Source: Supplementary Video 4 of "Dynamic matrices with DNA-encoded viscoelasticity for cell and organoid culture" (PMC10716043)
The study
The authors make a synthetic hydrogel (DyNAtrix) from very long polymer chains carrying RGD cell-adhesion peptides and held together by DNA crosslinks, and test it as a 3D matrix for cells and organoids.

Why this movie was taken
It is part of the tests with human bone marrow mesenchymal stromal cells (MSCs) embedded in the gel; actin in the medium limits DNA digestion by serum nucleases. On day 9 of culture the cells were stained for 30 min with calcein AM (green, marks live cells), then recombinant DNase I, an enzyme that cuts DNA, was added (2 U per well). The gel itself is not described as labelled here. Single panel: confocal volume (5x objective) shown as a 3D box in oblique view. Scale bar 300 µm. Methods: one image every 20 min for 2 h at 37 °C, which fits the 7 frames; the printed clock (0:00:00 to 0:00:06) appears to count frames, not real time.

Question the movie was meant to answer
What happens to the embedded cells and their calcein signal, and where are they in the volume, over time after DNase I is added?

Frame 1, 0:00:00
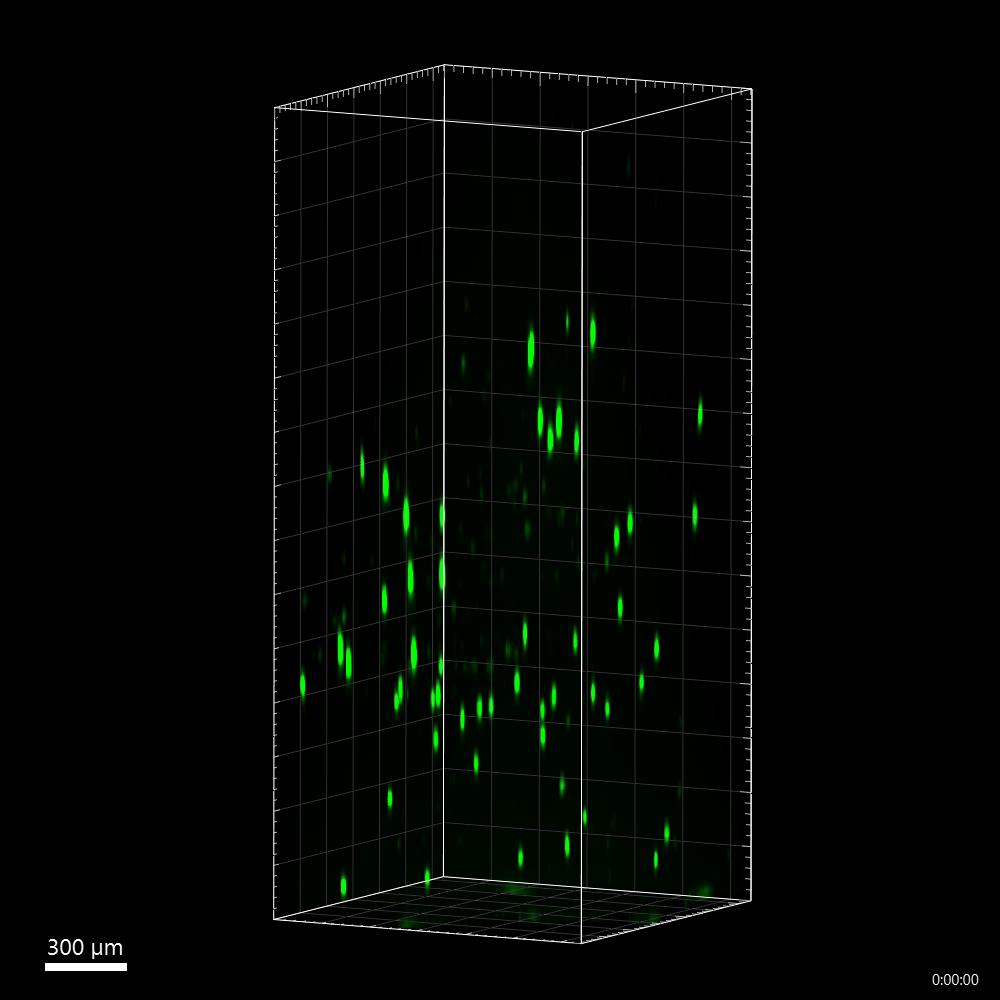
Mesenchymal stromal cells sit alive and suspended at many depths in a matrix that still carries their weight. After nine days in the gel, some fifty brightly calcein-loaded cells are scattered from near the floor to roughly two millimetres above it, mostly single, with very few at the bottom. Cells denser than the medium would settle if unsupported, so this spread implies that enough DNA crosslinks remain intact, whether or not DNase I has already begun to act.

The polymer chains offer RGD peptides, which cell integrins can bind, while DNA crosslinks join the chains into a network. Calcein AM enters cells and is cleaved by esterases into a fluorescent dye that an intact membrane retains, so brightness reports enzyme activity and membrane integrity. The dimmer objects may be weakly loaded or damaged cells, or lie where detection is poorer. The vertical stretch shared by all cells is probably axial blur from the 5x objective, so it says nothing about spreading.

Actin in culture binds and inhibits DNase I-type nucleases, protecting the crosslinks; the added recombinant enzyme should overwhelm that protection. The test separates two outcomes: cells sinking while still bright would mean the gel liquefied around living cells, whereas fading in place would suggest dye loss or death.

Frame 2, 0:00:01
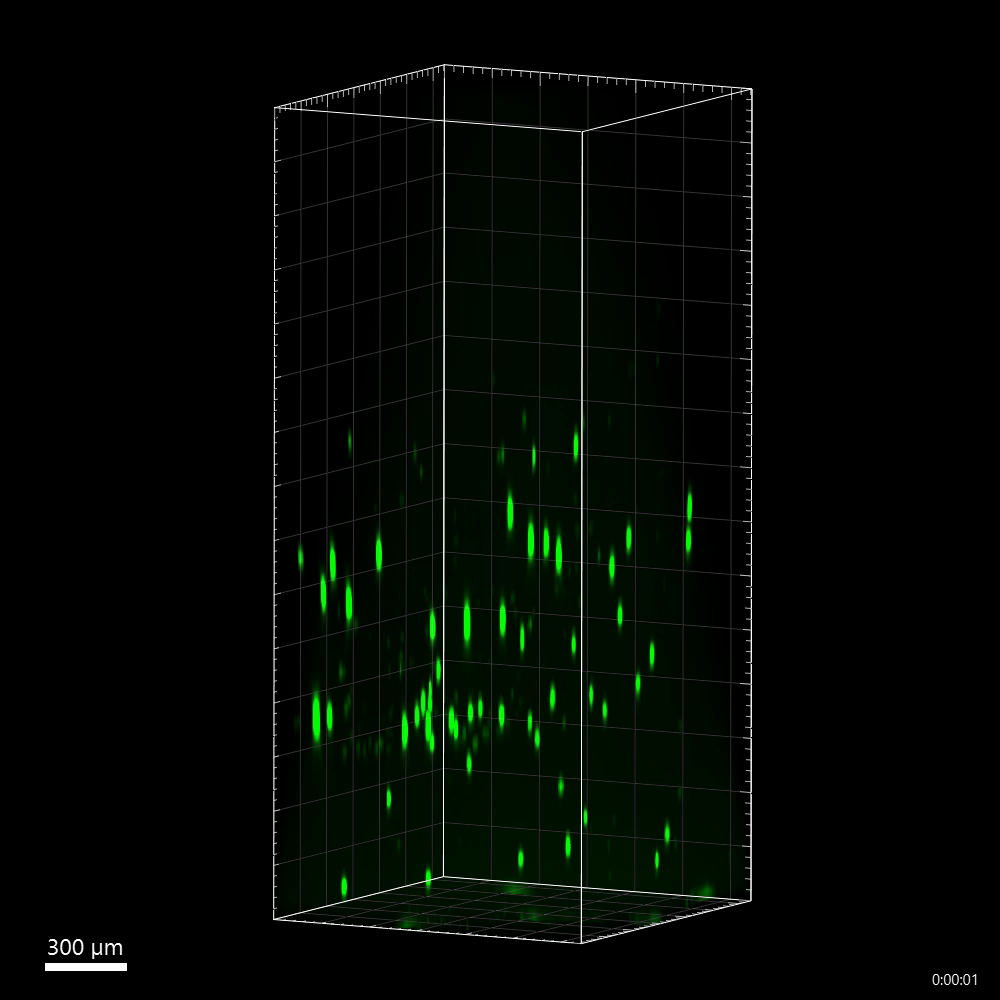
The upper part of the matrix is losing its grip on the cells while the lower part still holds. In roughly 20 min of real time, the highest stromal cells have sunk by several hundred micrometres, yet those in the lowest third have barely moved, which rules out drift of the whole sample. The sinking cells stay bright, so the gel is giving way around living cells.

This gradient fits DNase I entering from the medium above and cutting DNA crosslinks from the top down. Bright cells and faint objects are crowding about a third of the way up the occupied depth, roughly 600–750 µm above the floor, on one side, as if caught on a still-intact layer. On the opposite side, cells at 800–900 µm have moved by no more than about 30 µm, so the front is probably uneven. A free cell this size should fall about 10 µm per second in water, far faster than this average of a few tenths, so descent is probably limited by the advancing front or by viscous, half-digested polymer.

The faint rise in background may be calcein outside cells, but its source is unclear.

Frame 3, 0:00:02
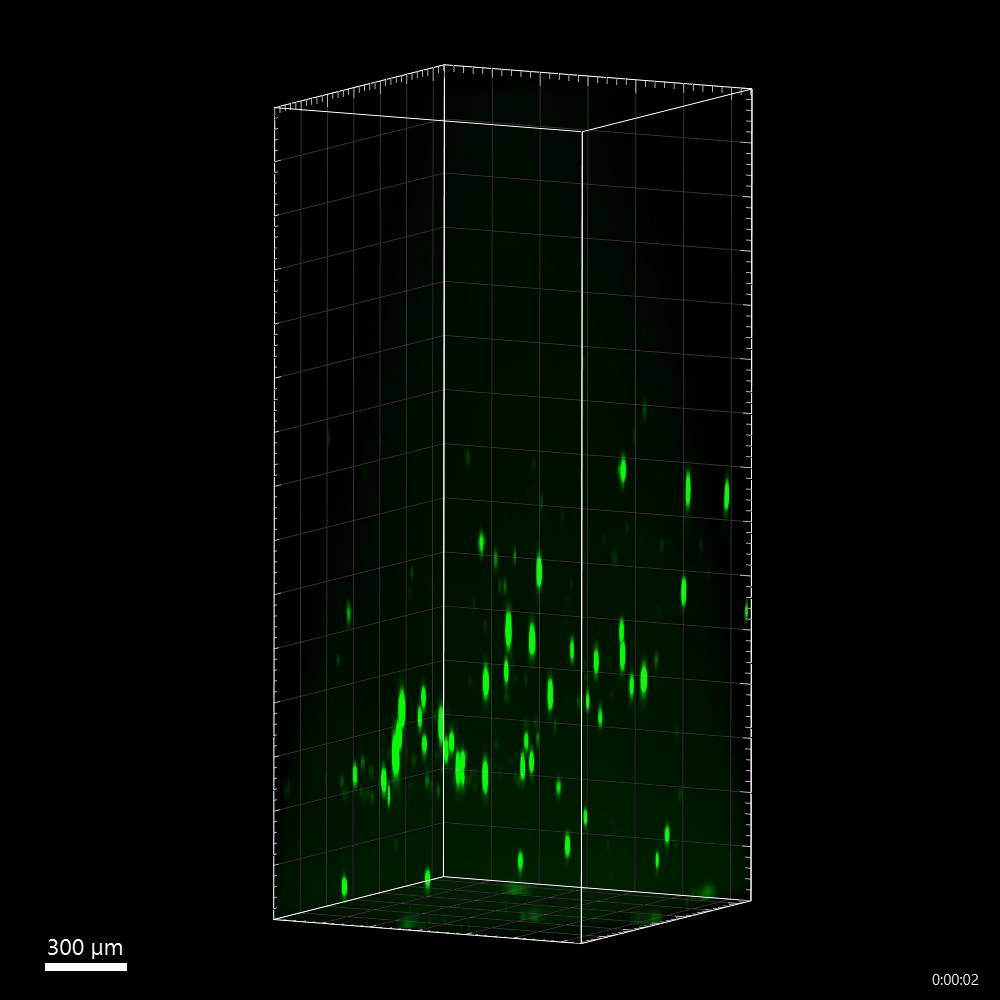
The digestion boundary is moving deeper, and the stromal cells come down with it, still bright and therefore still membrane-intact. The crowded layer of cells and faint objects on one side has dropped by roughly 150–200 µm in about 20 min, while the handful of cells below it, close to the floor, hold almost exactly the same positions. Such a sharp contrast between moving and fixed cells favours a front of crosslink cutting over uniform softening of the gel. DNase I probably has to diffuse in and cut enough crosslinks before each layer yields.

The layer now slopes, lying deeper on the crowded side. Upper cells have left that side, and others appear near the opposite edge, so material is also shifting sideways, perhaps by sliding or flow of liquefied polymer; individual paths are uncertain across a 20 min gap. Several cells still hang well above the layer, fitting slow settling through viscous remnants.

Background has risen again, most at depth, but bright cells argue against widespread dye loss.

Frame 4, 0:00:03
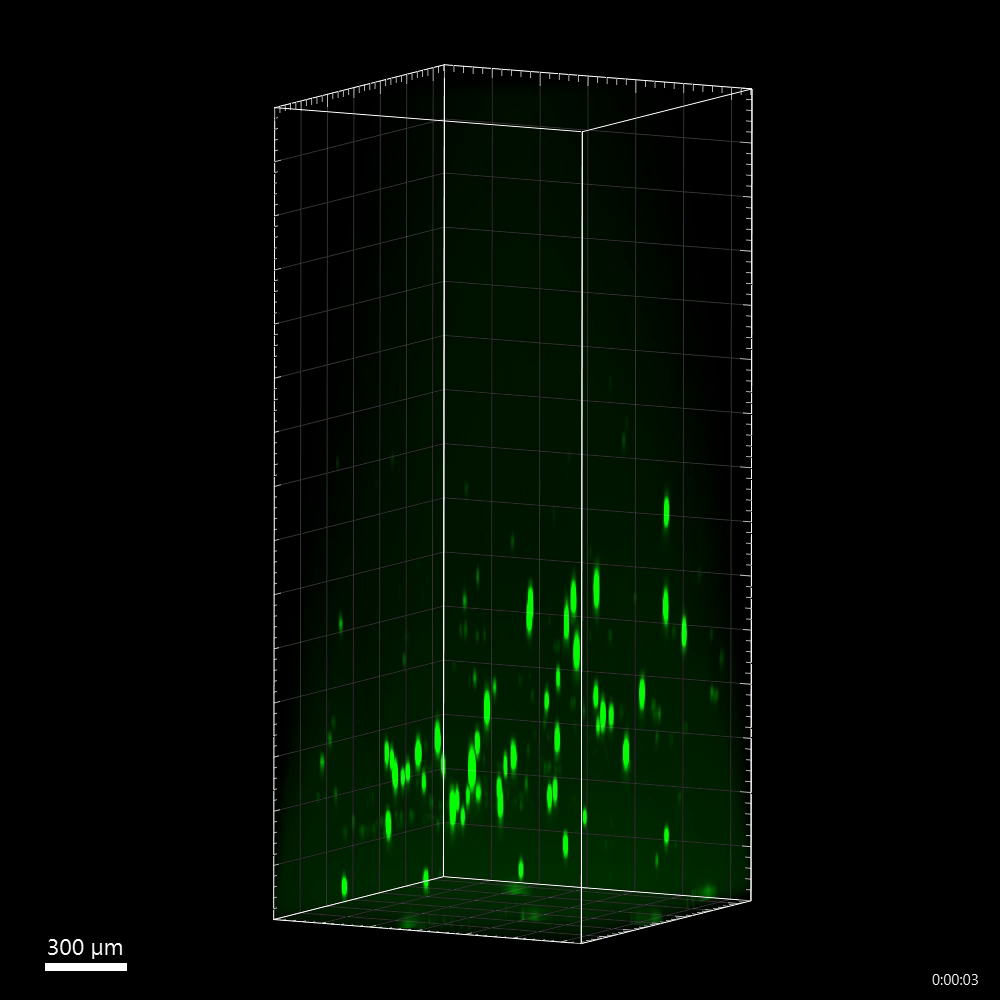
The lower matrix is still intact, and the softened zone has advanced roughly another 130–170 µm toward it. The lower edge of the crowded stromal cells and faint objects has dropped by about that much, passing the level of the topmost fixed cells, and most of the cells beneath hold their positions. One near the floor may be about 30 µm lower, too small a shift to call release. The advance is not clearly slower than before, although DNase I must diffuse farther and cut fresh crosslinks at each step.

One of the low cells on the uncrowded side has faded without moving: its displayed calcein signal fell by about 70% in this interval, while its close neighbour at a similar height stayed bright. It is still held by gel, so this looks like dye loss, and possibly death, in a single cell rather than release.

Above the edge, cells behave as if in fluid: the highest bright cells are lower, and several now group in the centre rather than near the side. Sideways mixing, probably slow flow of digested polymer, fits better than purely vertical settling.

Sinking cells remain bright, so most still retain calcein. Background has risen again, especially at depth; slight dye leakage or residual calcein AM hydrolysis could contribute.

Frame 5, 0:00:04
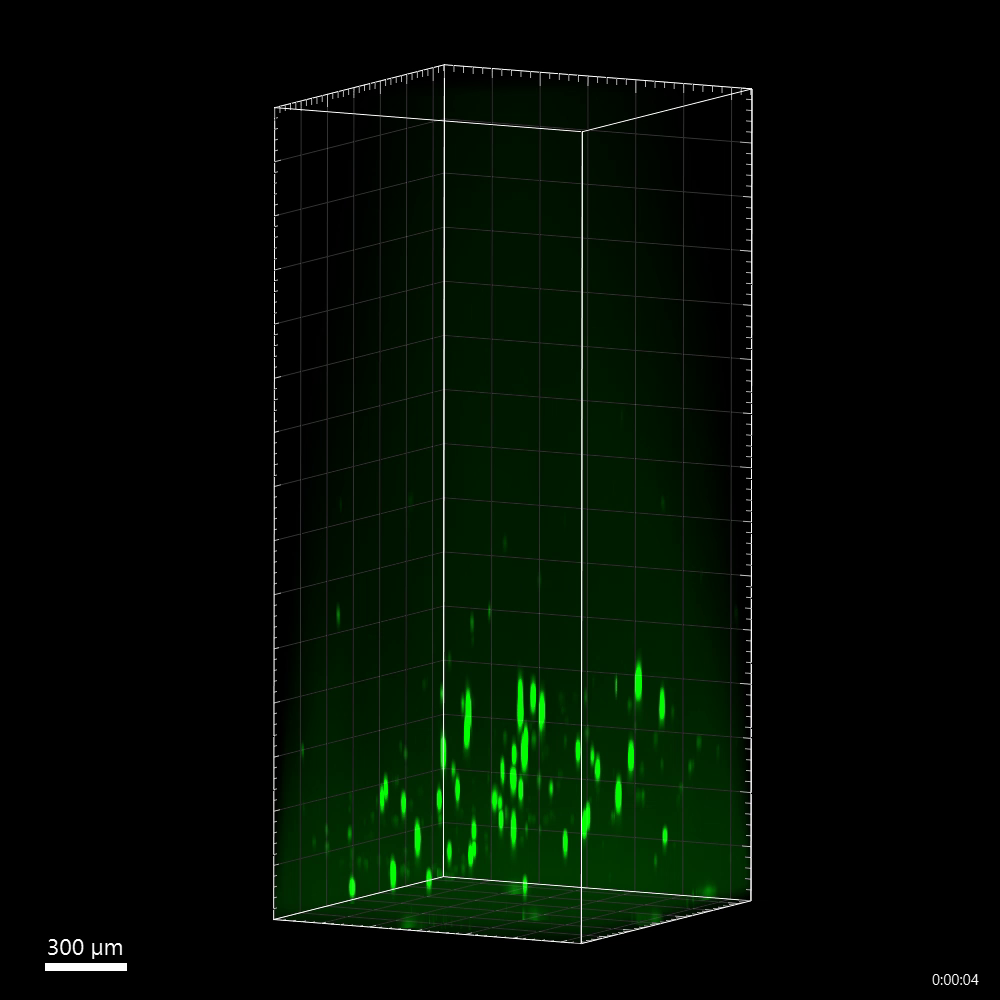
The softened zone is now close to the bottom of the matrix beneath part of the cell population. On the crowded side, a bright stromal cell lies at almost the same level as the lowest cells that have been held there, about 180 µm below the lowest bright cell of the crowd seen there last time. The two held cells beside it are still present, one shifted sideways by about 30 µm. A central cell near the floor, whose small shift was ambiguous before, is about 60 µm lower, so it probably is yielding. Several other low cells, centrally and on the opposite side, have not moved, so intact gel seems to remain there and the DNase I front is uneven. The lower edge of the crowd fell roughly 150 µm, about as fast as in the previous interval.

Higher cells sank faster, about 350–600 µm, compressing the population into the lower third. A central group appears to have come down and sideways together, keeping much of its arrangement, which fits shared flow of digested polymer better than independent settling.

Most sinking cells still retain bright calcein, so losing support has not caused widespread membrane failure. The one low cell that had been fading in place is dimmer again, without dropping.

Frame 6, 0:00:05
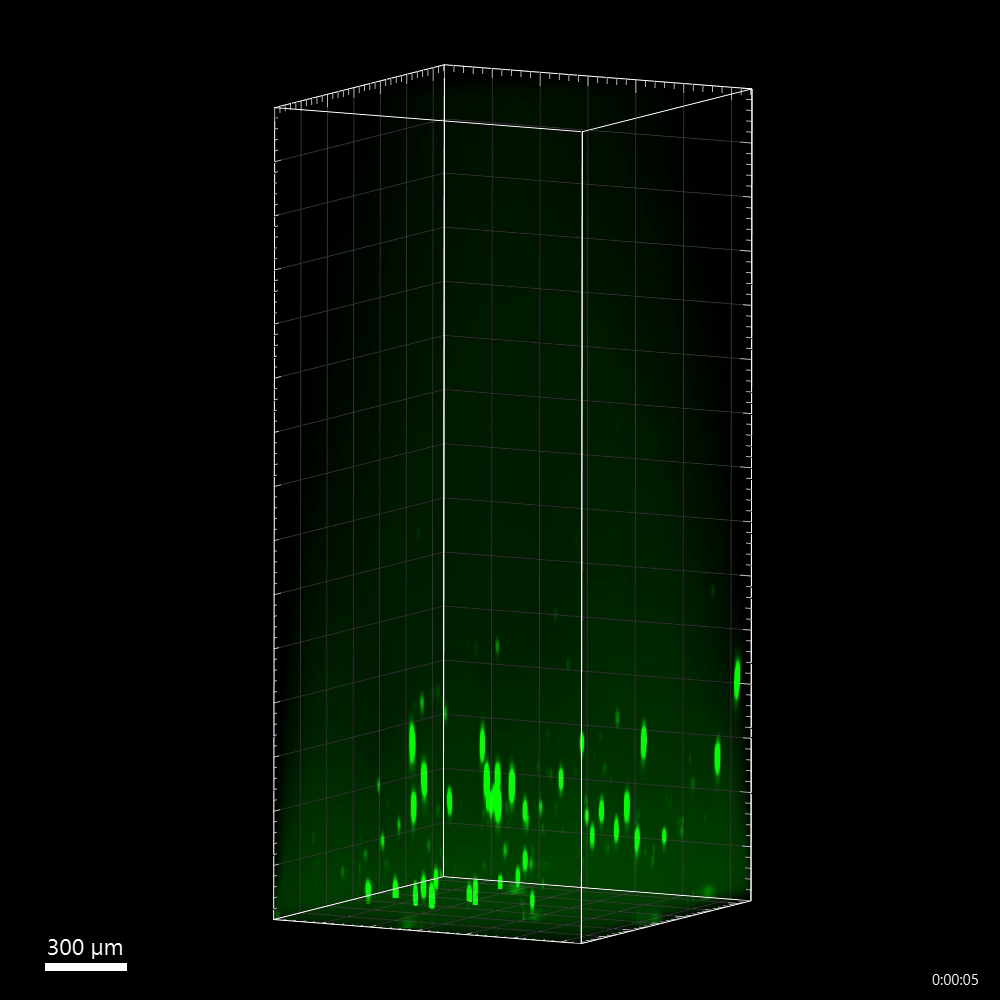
The gel has now failed down to the bottom of the imaged volume on the crowded side, and stromal cells are collecting there. About eight to ten bright cells lie at floor level, where only a few were close before. Several blurred profiles end abruptly at the volume's lower limit, so these cells have reached it and may be on the well bottom. Faint, broad glows at this level look like out-of-focus fluorescence from below, so the true bottom could lie slightly deeper.

The opposite side still lags: two low cells there have not moved, even though released cells now surround them. A more central low cell that was holding last time has left its place, probably because DNase I has cut enough crosslinks to release it, leaving only shrinking patches of intact gel. The fading cell near one of the held pair has almost vanished where it was, so it appears to have lost its calcein rather than dropped away.

Higher cells keep descending, roughly 150–250 µm for the central group, and spread sideways. A bright cell has appeared high at the far edge, perhaps carried in from outside the volume, which supports flow of digested polymer. Cells on the floor still retain bright calcein, so at this stage they have been released without widespread membrane failure.

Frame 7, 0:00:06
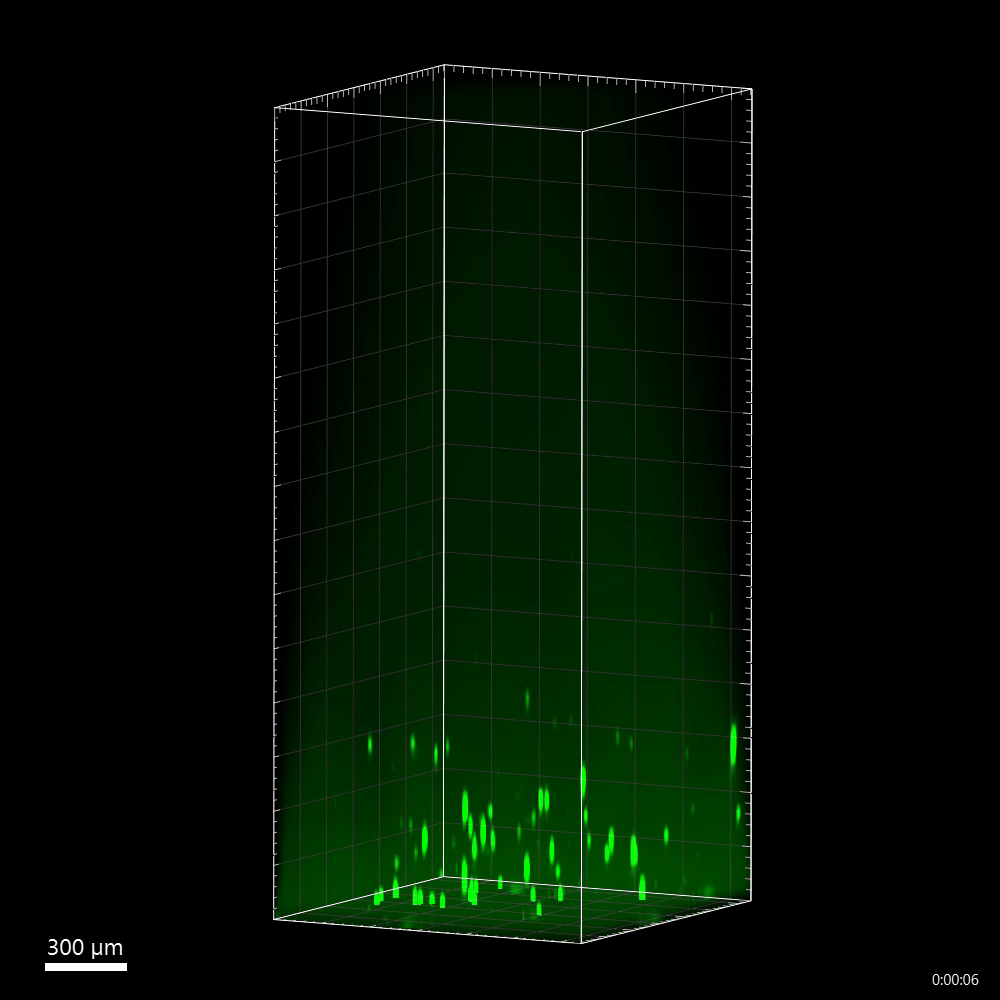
The matrix has lost its ability to hold nearly all the stromal cells, and released cells continue to settle onto the floor. Roughly a dozen to fifteen bright cells now end abruptly at the lower limit, up from about ten, and one has arrived on the lagging opposite side, so the softened zone probably reaches the bottom there too. Two low cells on that side still hold their positions, one roughly 200–300 µm up and the other probably somewhat higher, while other cells near them have moved, suggesting last pockets of uncut or poorly cut crosslinks.

Release is not yet complete sedimentation: the bright cell at the far edge sank about 240 µm in 20 min, still far slower than free fall in water, probably because the long polymer chains remain in solution and keep it viscous. The central cluster has dispersed, as slow flow would do.

Most cells still hold bright calcein after about 2 h; the low cell that faded where it stood is no longer detectable and is a clear exception. DNase I has therefore dismantled the support without obvious acute membrane damage to most cells, although longer-term health is untested here.

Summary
Living mesenchymal stromal cells were held in 3D by a network whose polymer chains are joined by DNA crosslinks; cutting that DNA turned support into slow sedimentation. At 0 min about fifty calcein-bright cells hung from near the floor to roughly 2 mm up. By 20 min upper cells had sunk hundreds of micrometres while the lowest stayed put, ruling out whole-sample drift and fitting DNase I digesting from the medium side downward. At 40–60 min cells crowded above a sloping boundary that descended roughly 150 µm or so per 20 min, and shifted sideways, as if digested polymer was flowing. At 80 min the crowd neared the floor and a few low cells began to shift; at 100–120 min bright cells collected at the bottom of the imaged volume and the population lay mostly in the lowest quarter or so. Release was incomplete: two low cells occupy almost unchanged positions throughout. One other low cell faded in place from 60 min. Descent of a few tenths of a micrometre per second suggests viscous remnants. Times assume 20 min per frame.

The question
After DNase I addition, the embedded cells leave their suspended positions, sink and accumulate at the bottom, while most remain calcein-bright. The movie answers the location part clearly: compare clock 0 (scattered), 2–3 (crowded above still-fixed lower cells) and 5–6 (floor layer). It answers the signal part only partly. Bright cells in every frame argue against widespread membrane rupture within about 2 h, but one held cell clearly lost its signal, saturated display and changing depth could hide partial dye loss elsewhere, and cells cannot all be tracked across gaps. This movie has no enzyme-free control. In the paper's companion movie of a gel protected by actin in serum medium, much of the gel body persists over 48 h, so collapse within 2 h points to the added DNase I; that movie shows no embedded cells, so the cause is strongly suggested, not proved.

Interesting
First, two low cells barely move for 2 h, although others at similar or lower heights are released. They may mark poorly digested pockets, or matrix that cells have reinforced or anchored. I am fairly confident of the positions, but not of the cause. Labelled DNA crosslinks and tracer beads imaged during digestion would separate these.

Second, a low cell close to one of these loses most of its calcein between 40 and 60 min and is undetectable by 120 min, without sinking first, while its neighbour stays bright. I am confident that it fades; whether it died, and whether DNase I had anything to do with it, is unknown. A death dye and a no-enzyme control would tell.

Third, cells move sideways in groups and sink far slower than expected in water. Digested polymer probably flows as a viscous liquid; I am moderately confident, although thermal convection could contribute. Faster imaging with inert beads, plus rheology of digested gel, would test it.

Fourth, diffuse background rises steadily, most strongly at depth, while most cells stay bright. Residual calcein AM hydrolysis, slow dye efflux or freed dye could contribute, and the depth gradient may be optical. I am sure of the rise but unsure of its source. Cell-free gels and no-DNase controls would help, with later viability assays for delayed damage.

